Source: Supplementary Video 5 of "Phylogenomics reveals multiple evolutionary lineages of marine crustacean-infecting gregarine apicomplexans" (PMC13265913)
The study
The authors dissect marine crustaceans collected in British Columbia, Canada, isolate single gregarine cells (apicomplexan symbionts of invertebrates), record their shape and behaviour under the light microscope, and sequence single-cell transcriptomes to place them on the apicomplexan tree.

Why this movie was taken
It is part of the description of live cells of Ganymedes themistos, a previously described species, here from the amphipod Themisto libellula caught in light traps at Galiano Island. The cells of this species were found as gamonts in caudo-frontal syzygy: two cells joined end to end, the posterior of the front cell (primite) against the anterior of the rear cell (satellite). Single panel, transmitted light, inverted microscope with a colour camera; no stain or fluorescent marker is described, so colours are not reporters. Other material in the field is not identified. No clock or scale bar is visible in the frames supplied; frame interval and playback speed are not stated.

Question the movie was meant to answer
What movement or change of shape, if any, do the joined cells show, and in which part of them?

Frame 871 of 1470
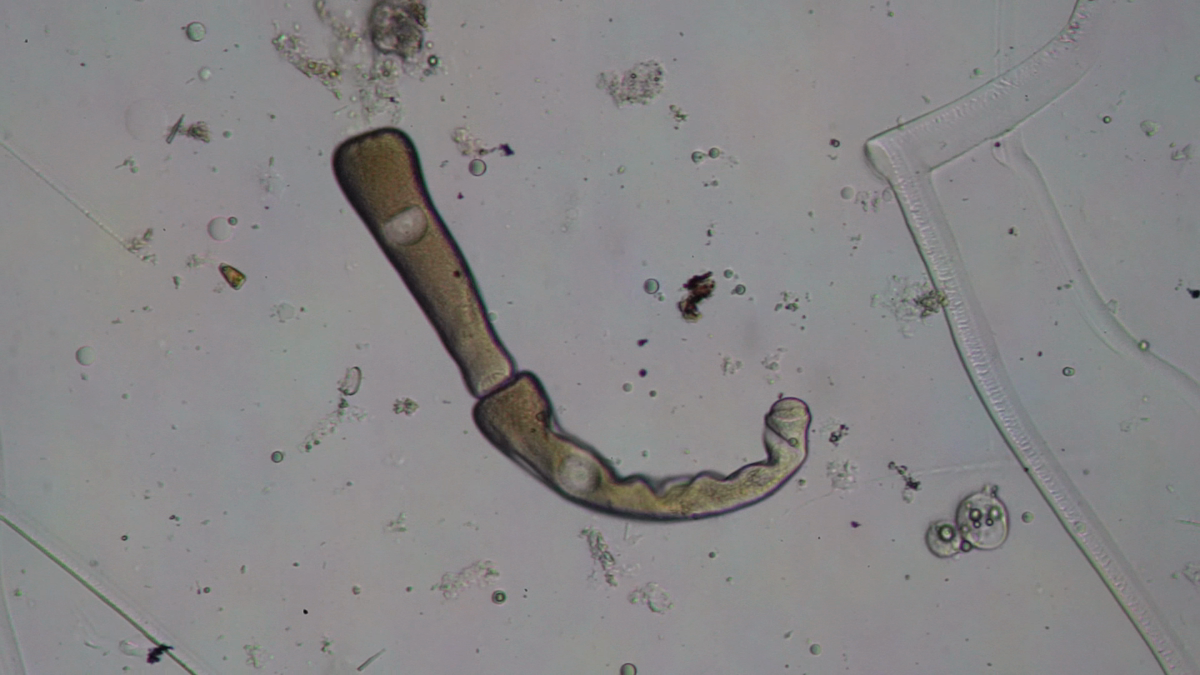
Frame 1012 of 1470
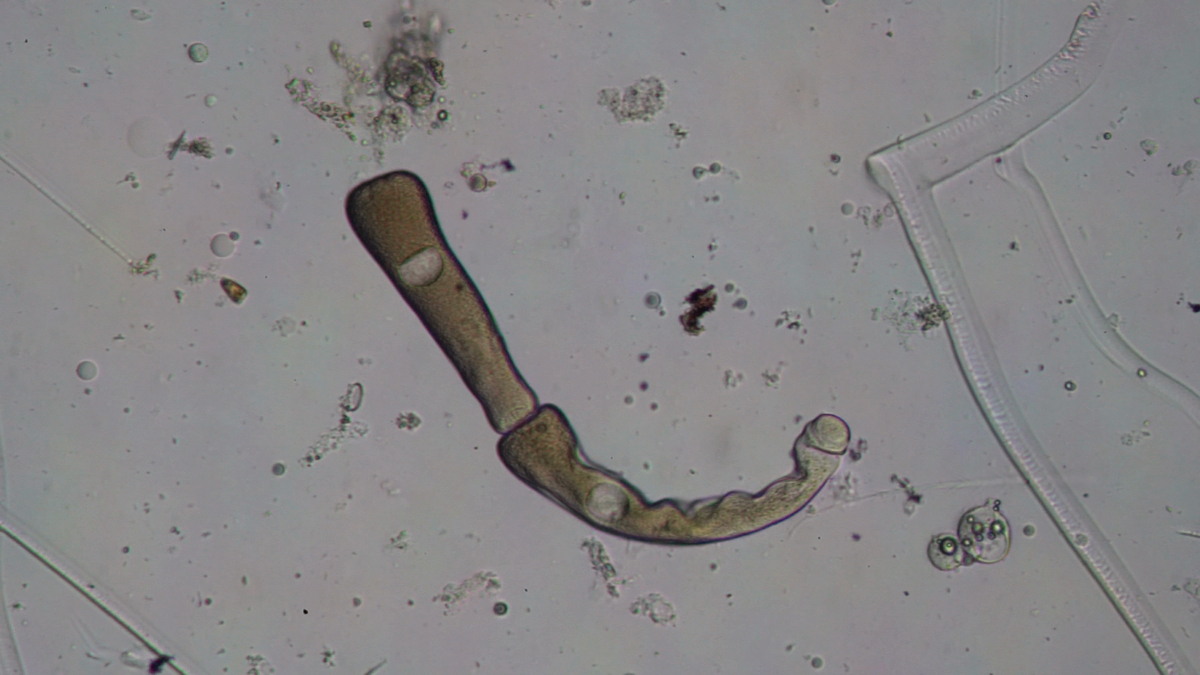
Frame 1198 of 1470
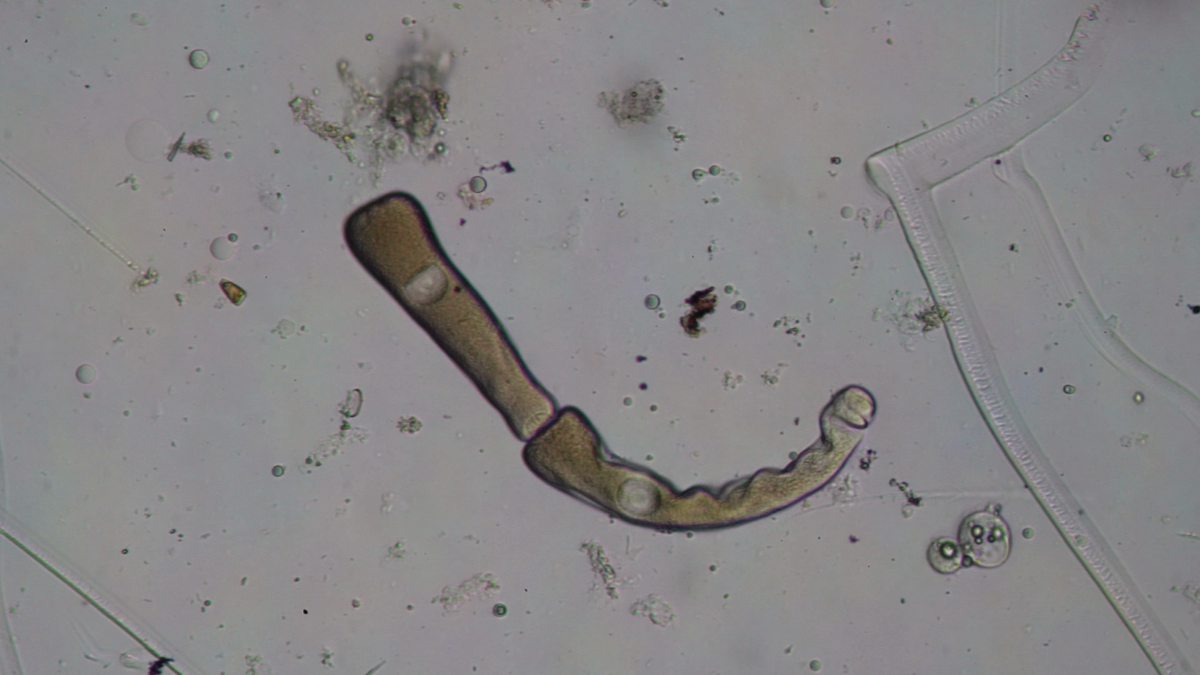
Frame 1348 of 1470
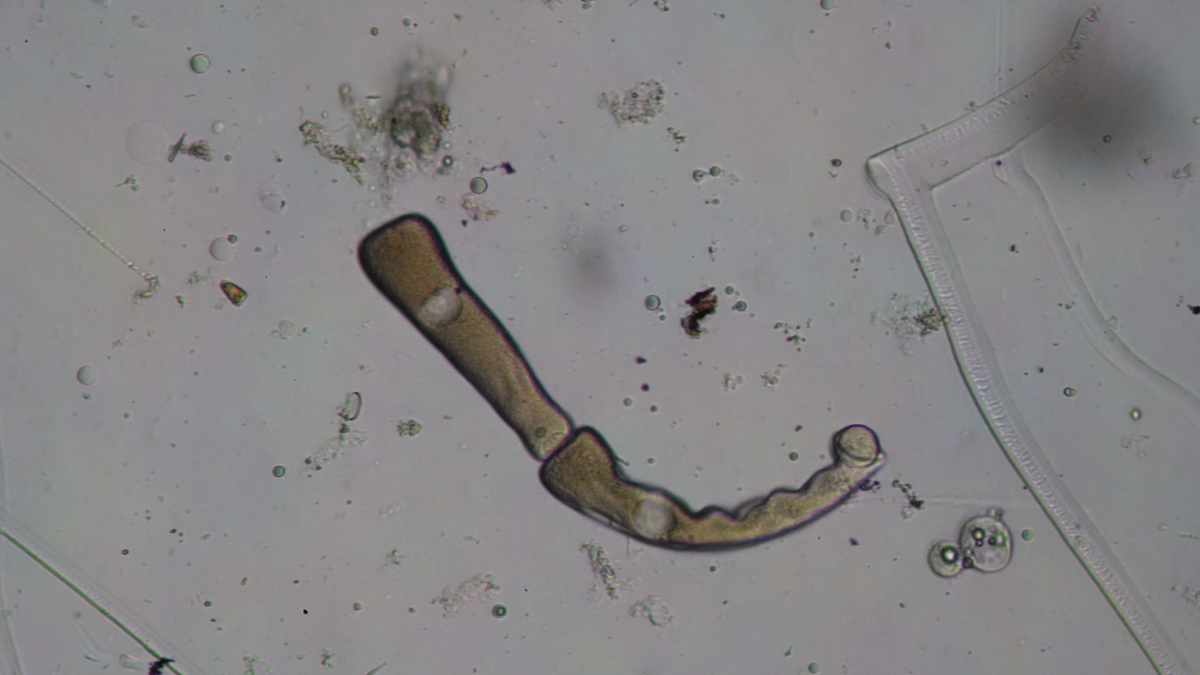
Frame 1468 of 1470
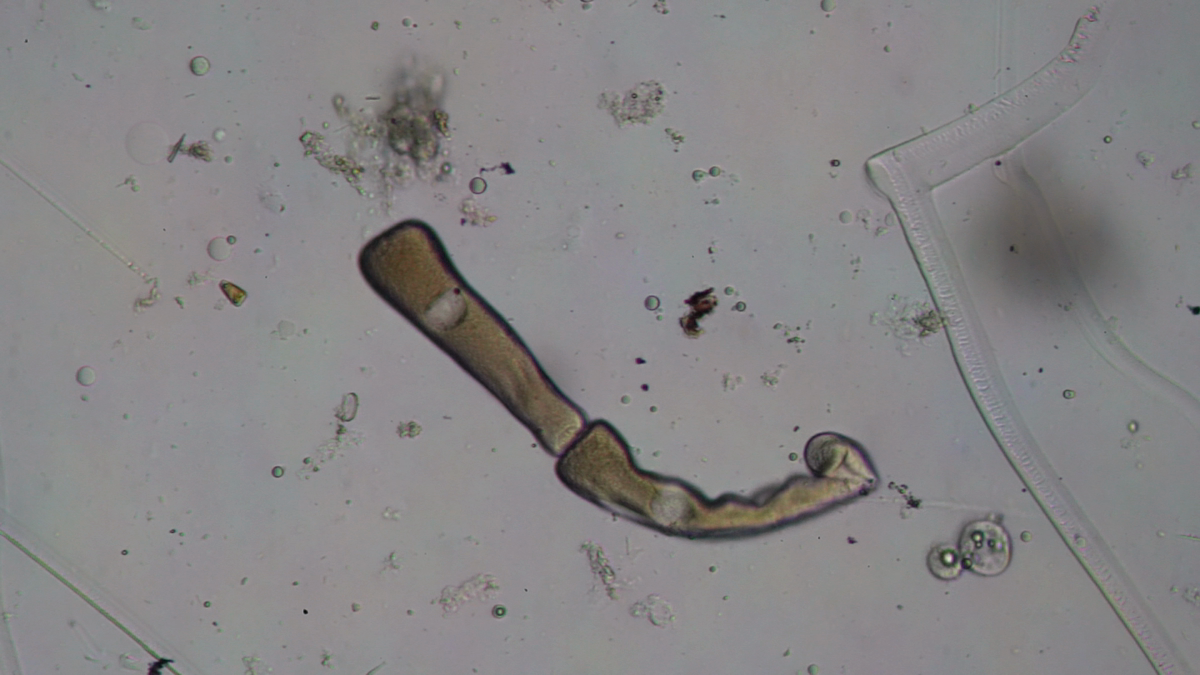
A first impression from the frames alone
The primite's front folds sharply back while the rest of the pair nearly stops. Seen: from about frame 1234 the epimerite is drawn backward, a pointed corner forms in the neck, and by frame 1468 the knob lies against the concave flank, about 16% closer to the junction. The last part (after about 1438) continues while both cells barely advance. The main bend and the satellite do not change. Inference: local contraction of the neck cortex is the best fit, because an advancing body cannot compress the front once it has stopped. Elastic recoil and contact with the small debris cluster at the corner remain possible. The background does not say that a gamont already in syzygy still has a mobile attachment organelle.

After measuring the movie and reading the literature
Front knob of paired gregarine folds back
In one gliding pair of single-celled crustacean symbionts, the knob at the front cell's tip folds back against its own neck, and the folding does not slow when the pair nearly stops; the authors already describe this knob as contracting.

Tests that would settle the mechanism cannot be run here: killed or inhibitor-treated pairs, more pairs, a side view, actin staining. The one internal test went against a general rule. Of 7 intervals in which the pair barely moved, only the last shows folding, and speed and neck length do not correlate.

What is seen is one fold in one pair. The knob at the free front end of the primite comes back against its own neck from about frame 1258. Knob-to-junction distance falls from 314 to 254 px (19%; 18% by hand), while nucleus-to-junction changes by 4 px, so the change is in front of the nucleus. Over the last 30 frames the body moves about 1-2 px and the knob 14-16 px; edges read from gridded crops agree. The rate is much the same before and after the stop, so my earlier statement that it accelerates is withdrawn.

Most of the shortening happens while the body still advances against a stalled neck corner. Compression can explain much of that, and the paper reports strong adhesion to glass. Continuing push cannot explain the last 30 frames. Active neck movement is therefore my best reading, at about 0.55 as a contributor. Delayed slippage remains possible. So does debris: the clump is no wall at onset, being carried about 29 px aside, but the corner slides into its grains in exactly those last frames. Focus and overlap mean part of the shortening may be tilt. Contraction of the neck cortex is untested.

The fold is not the only movement. Knob and neck change form earlier, with one slow shortening and re-extension between about 433 and 1258. An apparent cycle at 151-319 was a tracking error and is dropped. Repetition in another pair could not be tested; the other movie shows a different genus.

The source paper already states the core point: in paired gamonts 'the rounded epimerite exhibited contracting movement (Supplementary Video 5)'. Fig 2K is a still, Table S2 lists only gliding, and Fig 1E shows a contracting primite in another species. Outside it, Gregarina polymorpha gamonts bend the front acutely and pull it partly in, especially at barriers (PMC3849649), and some gamonts keep their epimerite (PMC8303630). What is left as new is the shape and timing of a single fold.

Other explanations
(1) Compression: front stuck while the rear advances. For: corner stays near x 882-890 during 1345-1438 by eye while the nucleus advances about 14 px; strong adhesion to glass is reported for this species; most of the shortening (about 52 of 66 px knob-nucleus) happens while the body moves. Against: last 30 frames. Contributor 0.6, sole cause 0.15.

(2) Delayed release of stored bending or slippage after the push. For: corner slips back after 1438; 6 of 7 slow windows show no comparable folding. Against: simple recoil should straighten the neck. As cause of the last part 0.2.

(3) Debris. As a fixed obstacle at onset: against, the clump is carried about 29 px aside and a gap is visible at 1276. As drag on or adhesion to the corner in the last 30 frames: contact is visible in a check and is not excluded, 0.2. As a trigger for active bending: open (G. polymorpha bends especially at barriers).

(4) Tilt out of plane: focus shift and overlap. Contributor 0.5; it is still movement of the knob.

(5) Surface gliding of the neck or knob running backward on glass: not separable, 0.15.

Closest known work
Nearest: PMC13265913 (source, passages and figures opened): same movie; contraction of the epimerite in a paired gamont is stated. Left over: shape and timing of one fold. It also reports a Cephaloidophora quadrae primite bending in half while gliding (text, Fig 1E).

PMC3849649 (passages opened): Gregarina polymorpha gamonts bend the front to a right or acute angle, especially at barriers, and pull it partly in with pleating; satellites passive; contractile elements and rib-like actin myonemes discussed. Differs: insect host, protomerite, another family.

PMC8303630 (passages opened): retractable-epimerite hypothesis; permanent epimerites in some gamonts; actin at the epimerite base. Differs: attachment and detachment, not Ganymedes.

PMC3416826 (passages opened): contractile apical region of G. cuneata; reversible retraction discussed. Differs: epimerite lost in gamonts, mostly fixed material.

PMC3069048 (passages opened): G. themistos phylogeny; no epimerite movement in the passages read.

Original G. themistos description not found in the open set.

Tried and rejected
Template tracking of the knob drifted, replaced by a circle fit; that fit is off the knob at about 151-319, so those values are dropped. 'Several cycles' narrowed to one slow shortening and re-extension before the fold. 'Shortening accelerates as the pair slows' withdrawn. A general link between stopping and folding rejected: 1 of 7 slow windows, no correlation. Automatic corner tracking failed. Debris as a fixed obstacle at onset rejected; debris contact in the last frames not rejected.

